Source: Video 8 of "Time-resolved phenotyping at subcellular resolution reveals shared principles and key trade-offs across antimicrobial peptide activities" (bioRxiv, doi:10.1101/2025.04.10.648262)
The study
The authors use time-lapse microscopy and microfluidics to follow how natural antimicrobial peptides and synthetic mimics act on E. coli, in sparse cells, dense populations and biofilms.

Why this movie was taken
It is part of the dense-population experiments. E. coli strain CJW7845 (MG1655 background; its periplasmic mScarlet-I and cytoplasmic mTagBFP2 are not shown) grows in wide trenches, about 7 µm wide and 34-38 µm deep. They open at the top onto a channel with constantly flowing medium, so anything added to the medium arrives from that end. Cecropin A (CecA, 2X MIC) and SYTOX Green (5 nM) are added to the flow; the label "+ CecA" marks treatment. Grey is phase contrast. Green is SYTOX Green, a dye that binds nucleic acids and reports cells with permeabilized membranes. One panel shows six trenches. The printed clock (read as h:min) runs from 00:00 to 09:28; the exact frame interval is unsure (1 min in the methods, possibly 2 min here). 37°C. Scale bar length not printed.

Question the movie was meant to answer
After CecA is added, which cells, if any, take up SYTOX Green, where and when, and what happens to the population in each trench?

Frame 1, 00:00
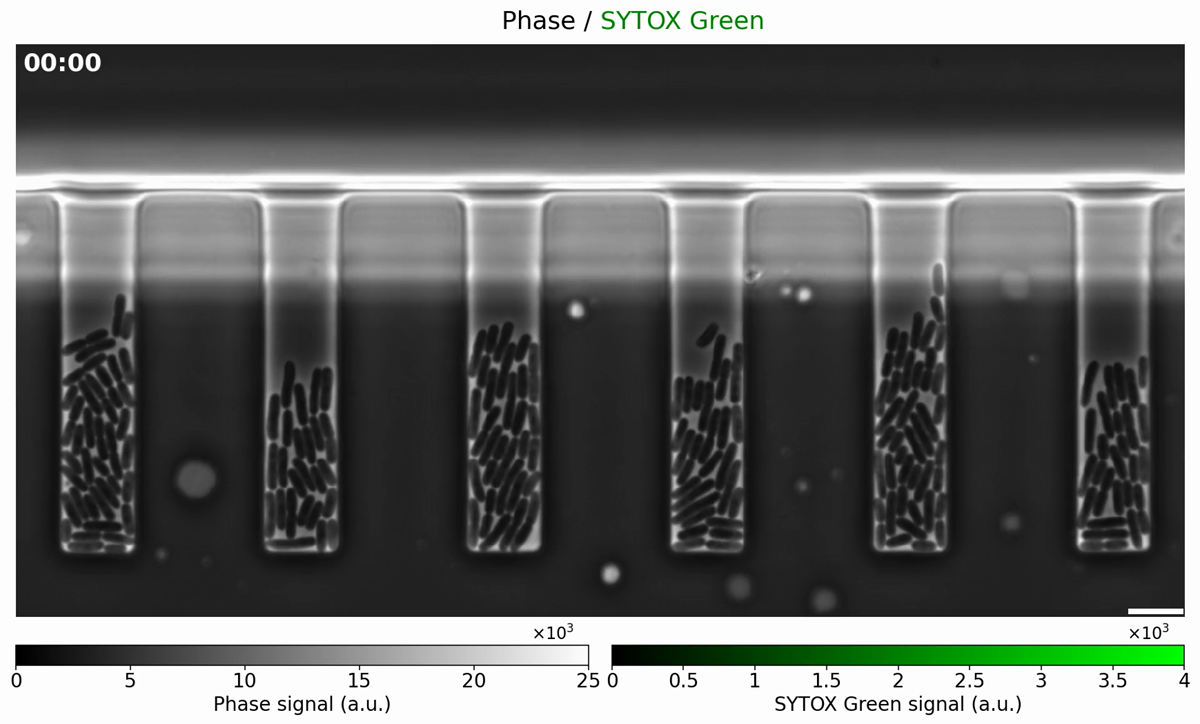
Each trench holds a small, crowded colony of *E. coli*, fed by diffusion from the flowing channel at its mouth. As cells elongate and divide, they should push their neighbours toward this only exit, where the flow can carry off the overflow. CecA will arrive by the same route. From other work, this cationic, amphipathic peptide binds the negatively charged lipopolysaccharide of the outer membrane, then disrupts the inner membrane. SYTOX Green is kept out by intact membranes, so its signal will mark cells whose barrier has failed enough for the dye to reach DNA and RNA. The test is whether crowding changes who dies: cells nearest the mouth meet the peptide first, and by binding it they could leave less for those deeper in.

No treatment label is present yet, and the cells look healthy: uniformly phase-dark, smooth rods, as expected of dense, intact cytoplasm, with some paired end to end as if recently divided. None shows SYTOX signal, though the dye may not have arrived yet. The colonies fill roughly the inner half to two-thirds of their trenches, and to different depths, so they have room to grow and probably began with different cell numbers. Growth itself cannot be judged from one frame.

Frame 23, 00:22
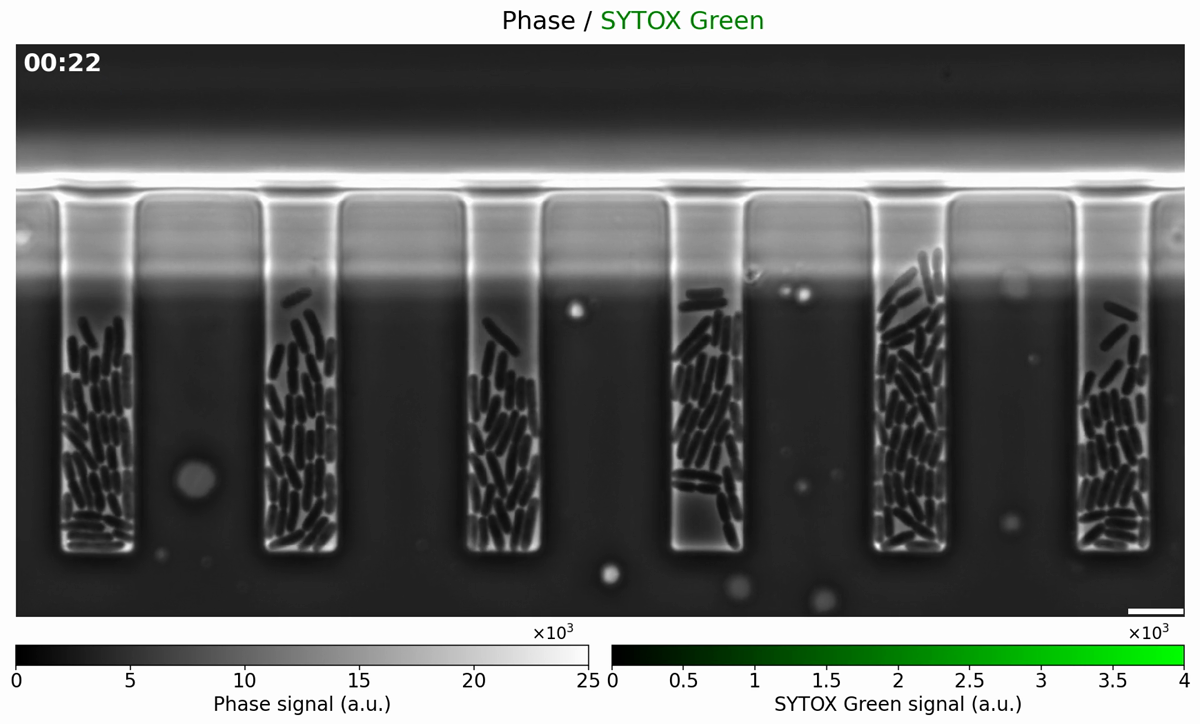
The colonies are growing, but they also lose cells, so each trench's population is a balance of division and escape. In the second and fifth trenches the packed column lengthens toward the mouth, as expected if elongating rods push their neighbours toward the only exit. The third colony advances until about 00:07, then its outermost cells loosen, turn sideways and disappear over the next ten minutes, leaving a shorter column. The first and sixth also shed cells. These losses begin well inside the mouth, which refines my earlier picture: cells at the loose front can probably swim or drift out before growth pushes them into the flow.

In the fourth trench, a pocket opens at the closed end from about 00:07 as the pack shifts outward. Wedged, growing rods may be lifting it, so its advancing front overstates growth. The cells bordering the pocket stay phase-dark, arguing against lysis. No SYTOX signal or CecA label appears, making this turnover the untreated baseline.

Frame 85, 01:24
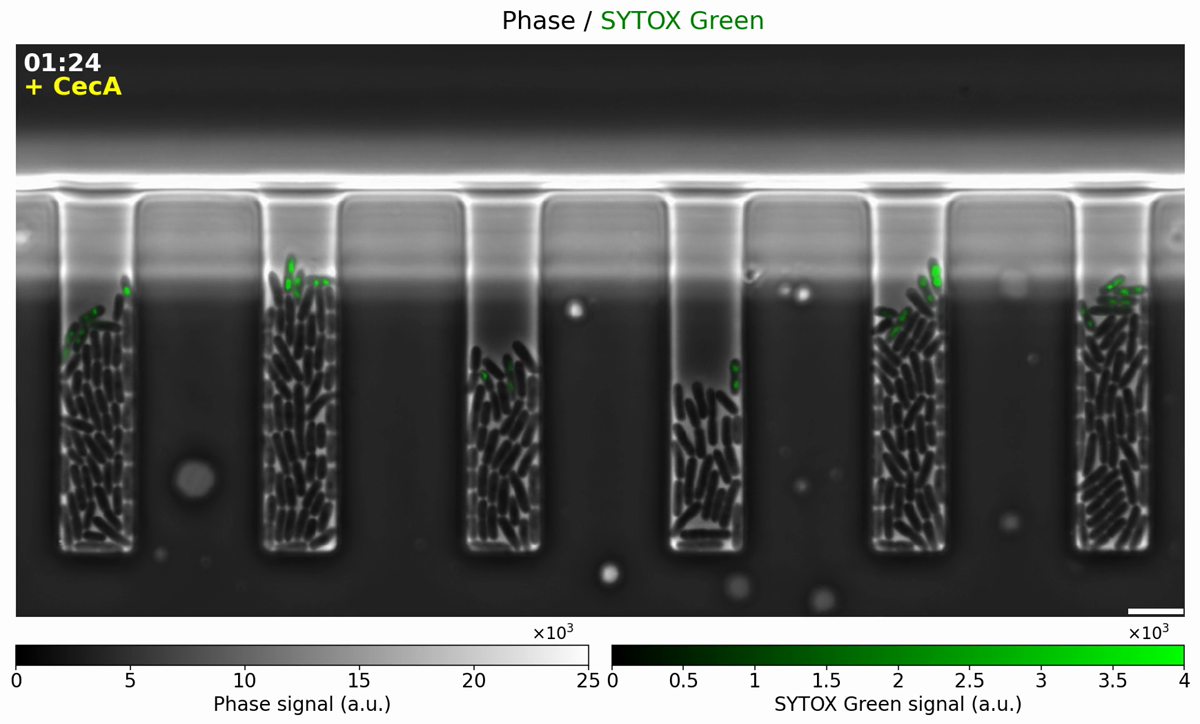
CecA is now permeabilizing cells, but only in the outermost layer or two of each colony. The treatment label appears at 00:23, yet SYTOX is first visible 30 minutes later: in the fifth trench at 00:53, the first and sixth by about 00:58, the second by 01:07, the third by 01:14 and the fourth by 01:20. The order roughly follows how far each front lies from the mouth. The delay probably combines peptide delivery with its gradual build-up on the envelope; replacement of exposed front cells may lengthen it. The dye concentrates in compact patches within cells, probably nucleoids.

Deeper cells stay phase-dark and unstained. Stained front cells could also deplete the 5 nM dye, but after 01:03 most columns lengthen, carrying stained cells in the second trench toward the mouth, so the interior is still growing. This fits outer cells binding CecA and sparing those behind, though a slowly advancing peptide front remains possible.

Until about 01:00 unstained front cells keep leaving, most strikingly from the fourth colony after it refills its pocket: escape, not visible killing. Stained cells mostly stay put, perhaps because they no longer swim, and may begin to cap the colonies.

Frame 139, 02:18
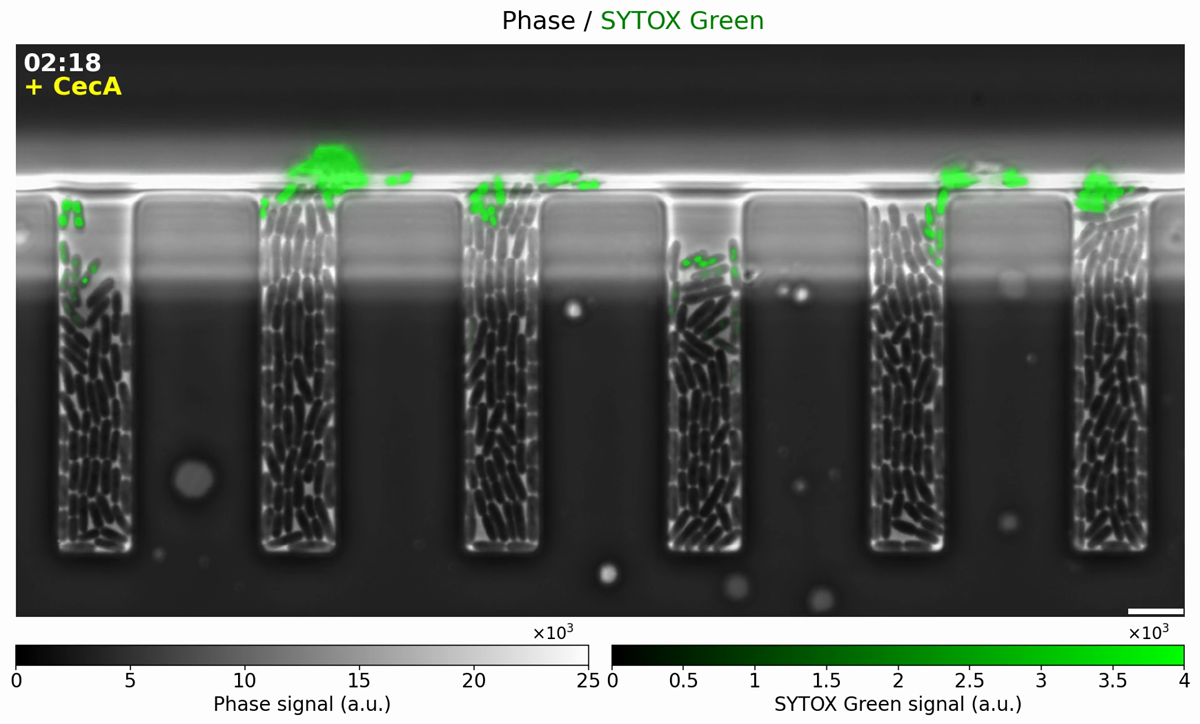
The interior of each colony keeps growing under CecA and pushes most of its permeabilized cells out. In the third and fourth trenches the column nearly doubles in length over 54 minutes, carrying a stained cap outward. The second colony reaches the mouth by about 01:42, the first, fifth and sixth by 01:51 to 02:00, and the third by 02:18. The first caps then break away in steps: rafts of stained cells leave the sixth mouth between 02:05 and 02:09, the first at 02:08 and the fifth between 02:11 and 02:16. Such group losses suggest that dead cells stick to one another but are weakly anchored. In the first trench the unstained front cells go with the raft, which probably plugged them in.

Other permeabilized cells stay behind. On the walls of the first, third and fourth trenches, dim stained cells hardly move while unstained neighbours grow past, probably because they no longer grow and adhere to the wall.

No new staining appears deeper in the pack, which weakens the idea of a slow peptide front. Unstained cells now lie at the mouths of the second and third trenches. Dead cells there may soak up peptide, as reported for LL-37 in *E. coli* (PMC6298785), or these arrivals may not have been exposed long enough.

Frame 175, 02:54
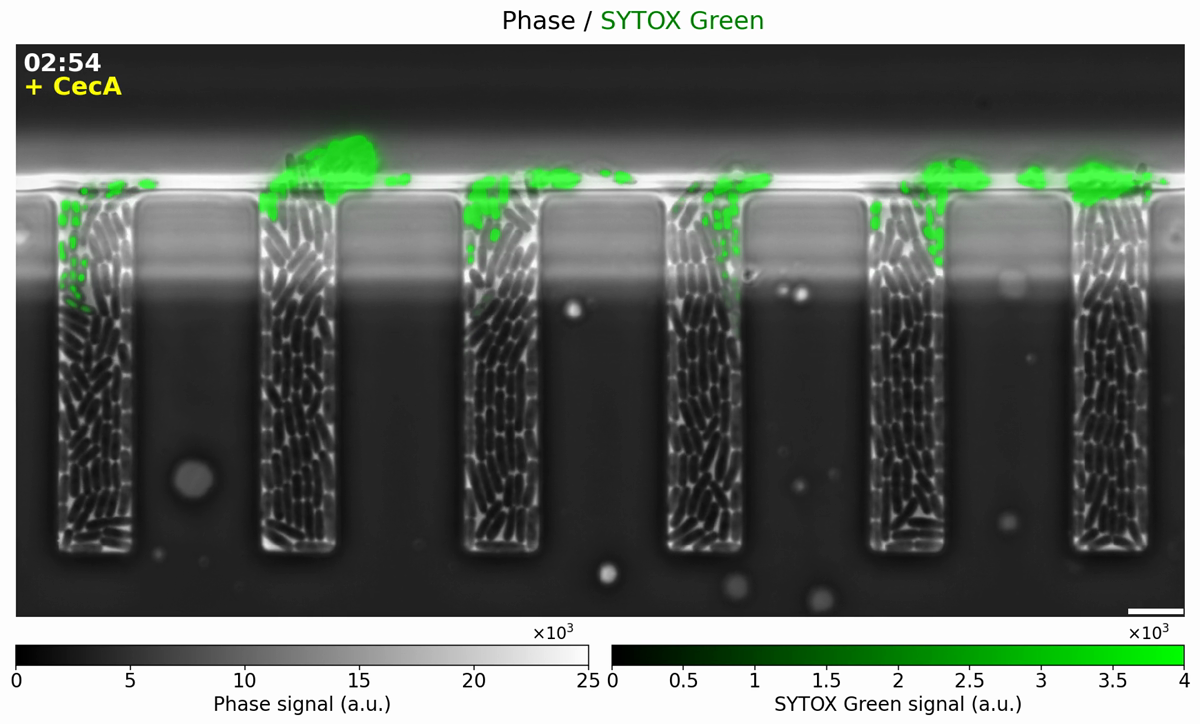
The intact interiors have now grown back to every mouth, so under continued CecA each trench acts as a conveyor. The fourth colony gets there by about 02:36, pushing part of its stained cap into the channel, and the first by about 02:48. Phase-dark, unstained cells fill nearly all of the packed depth, so replication still outpaces killing. Part of the second trench's channel clump tears off at 02:20, but the clump then regrows as more stained cells are delivered.

The conveyor clears dead cells unevenly. In the first, third, fourth and fifth trenches stained cells line a side wall while unstained neighbours grow past them, probably through adhesion or slower movement at the wall. In the third, dim stained cells left deep on the wall move outward from about 02:45 toward the mouth patch, so their hold was not permanent.

A few more cells stain just inside the mouths of the third and fifth trenches, and unstained cells lodged in the channel beside the third appear to stain by about 02:42. Cells at the mouth are therefore probably not resistant. Peptide capture by dead cells may protect them, but rapid replacement may also expel them before enough CecA accumulates.

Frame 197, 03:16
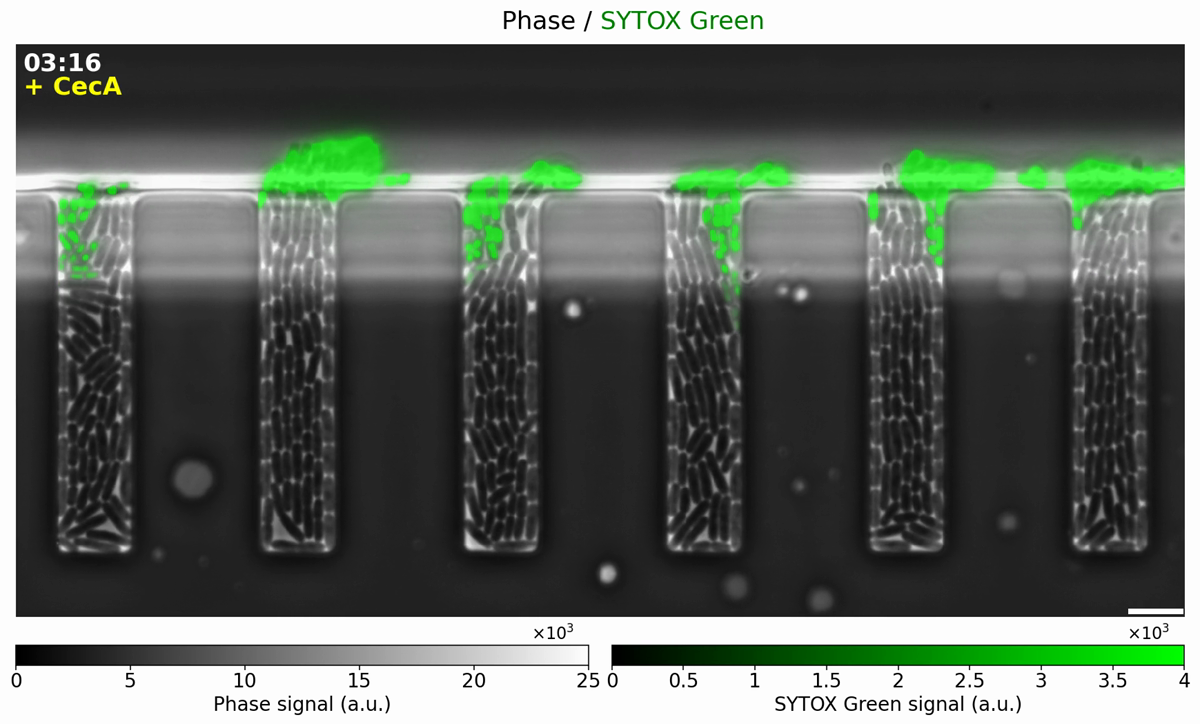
The colonies have settled into a standoff: CecA kills at the mouth while the interior replaces what is lost. SYTOX-positive cells now extend farther across the fourth and sixth mouths, and the channel deposits there and at the fifth grow, while the first's mostly detach between 03:09 and 03:13. Unstained rods still protrude into the channel beside some deposits, so permeabilization probably follows exposure there.

In the second trench, the disordered cells near the mouth turn and partly clear until about 03:09. Then parallel files of unstained rods fill the space and press against the stained clump. Growth toward a single exit probably aligns them.

The third trench's wall patch is still growing: its stained area rises by about half, and its inner tip lengthens from roughly 7.5 to 9 µm inside the mouth. Dim stained cells arriving along the wall and fresh casualties beside the patch probably both contribute. Unstained neighbours thin out beside it, suggesting that intact cells leave more readily. The inner edge of the first trench's patch instead shifts outward, so any attachment there is weak enough to yield. Away from these walls, deeper cells remain phase-dark and unstained, so killing is not spreading through the pack. Retained dead cells could capture peptide, though this remains untested.

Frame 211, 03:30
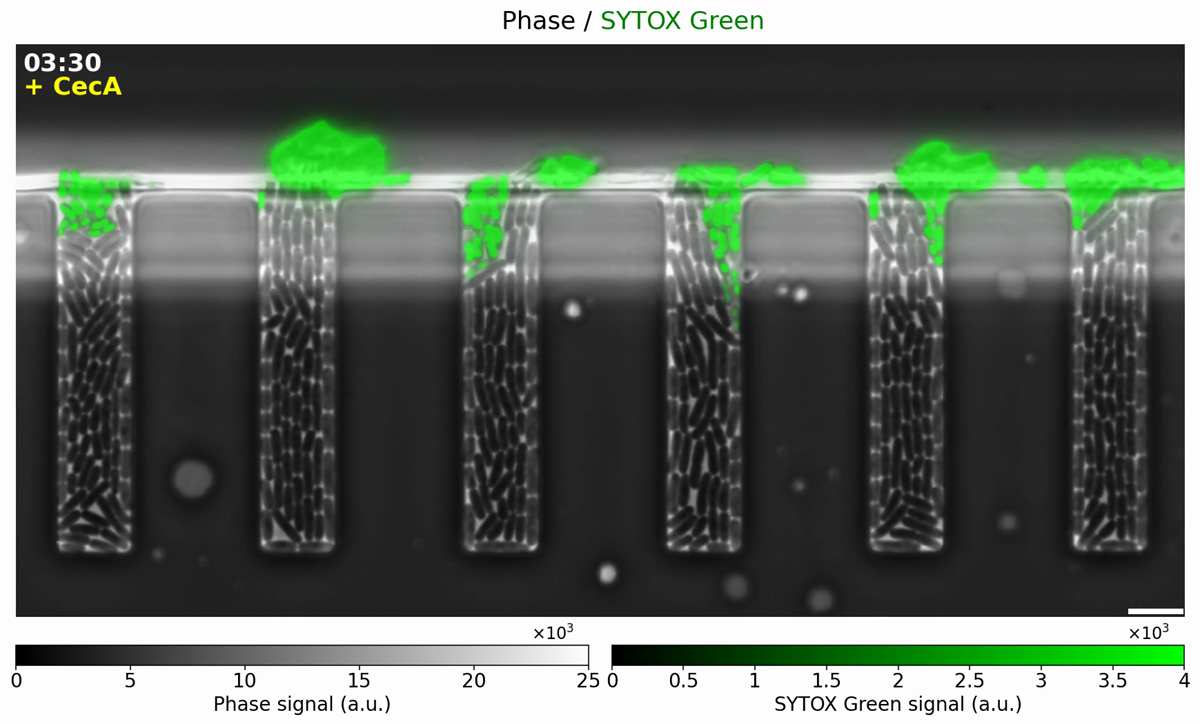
Growth pressure from the intact cells is now reshaping the dead caps, and how far each yields probably depends on how firmly it is held. In the first trench, unstained rods press outward from behind, and by about 03:23 the SYTOX-positive patch has shortened toward the mouth and spread across most of its width. The patch may be mainly repacked, though some new staining cannot be excluded. In the second, aligned unstained files fill the mouth and push the stained clump farther into the channel.

The third trench's patch barely moves. Unstained cells slant around its inner edge and refill the gap beside it, so the thinning I noted was temporary. Rods emerging through this passage bend or turn in the channel without visibly staining, consistent with brief exposure before removal.

The fourth trench's wall patch also persists, while the sixth's spreads slightly inside the mouth. Deep cells remain phase-dark and unstained. Staining beside unstained neighbours shows that position alone does not set a cell's fate; residence time at the mouth probably matters too.

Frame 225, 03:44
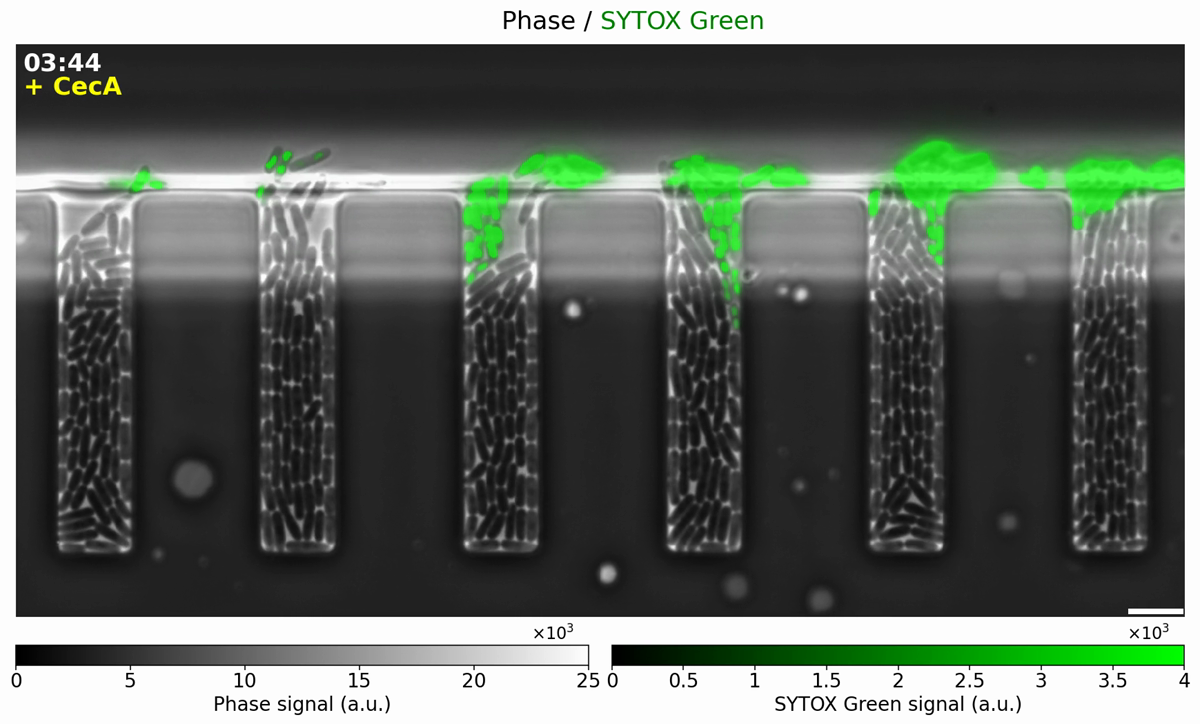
Two dead caps have now broken away, so the intact cells behind them are newly exposed. In the first trench, growth pushes the SYTOX-positive patch outward at 03:32, and nearly all of it is gone by 03:35. The second trench's large channel clump holds until 03:42, then mostly disappears by 03:44. Such abrupt, collective losses suggest that the dead cells cling to one another and that growth pressure plus flow overcame their weak anchorage.

In both trenches unstained rods then loosen. In the first, the front cells leave, opening the mouth by 03:37, and those behind turn sideways as their confinement relaxes. The caps therefore probably also acted as plugs, retaining intact cells. In the third, unstained cells again leave the gap beside the persistent patch.

Losing the caps offers a natural test of peptide capture. The uncovered cells inside the first trench stay unstained for about nine minutes, but the original staining delay was longer, so protection by dead cells remains undecided.

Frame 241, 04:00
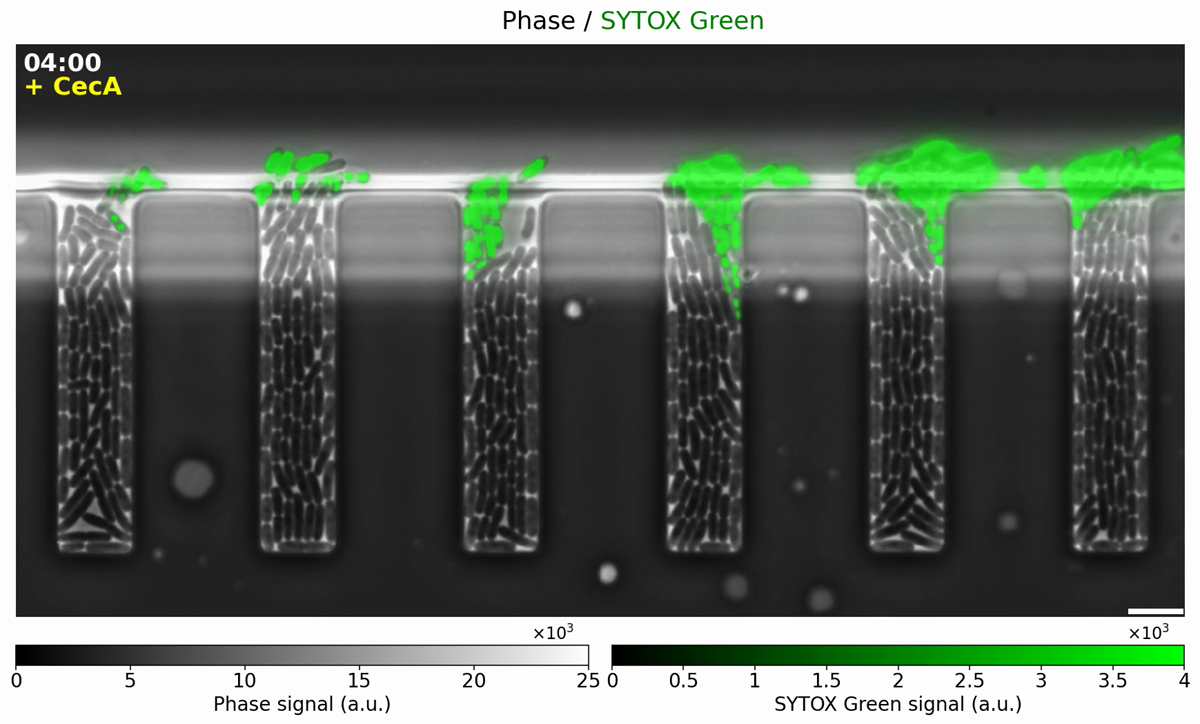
Newly exposed cells are now being permeabilized, so the caps are partly rebuilt from fresh casualties. In the first trench, a SYTOX-positive cell appears just inside the mouth by 03:55, about 20 minutes after the cap left, and another joins it by 04:00. This weakens the idea that the uncovered cells were resistant, but most neighbours remain unstained. The delay is shorter than the 30 minutes or more between the treatment label and the first staining, as expected if that earlier lag also included delivery of the peptide. It still does not separate loss of peptide capture from exposure time.

At the second mouth, rods that were only patchily stained at 03:44 become more fully stained, and others join them along the lip. Cells that lodge there probably stay long enough to accumulate CecA.

The third trench's channel clump mostly detaches between 03:52 and 03:55, yet its wall patch holds, so the two were not firmly joined. Dead material instead spreads across the fourth mouth and expands at the fifth and sixth, where aligned unstained files press from behind. Deep cells remain phase-dark and unstained.

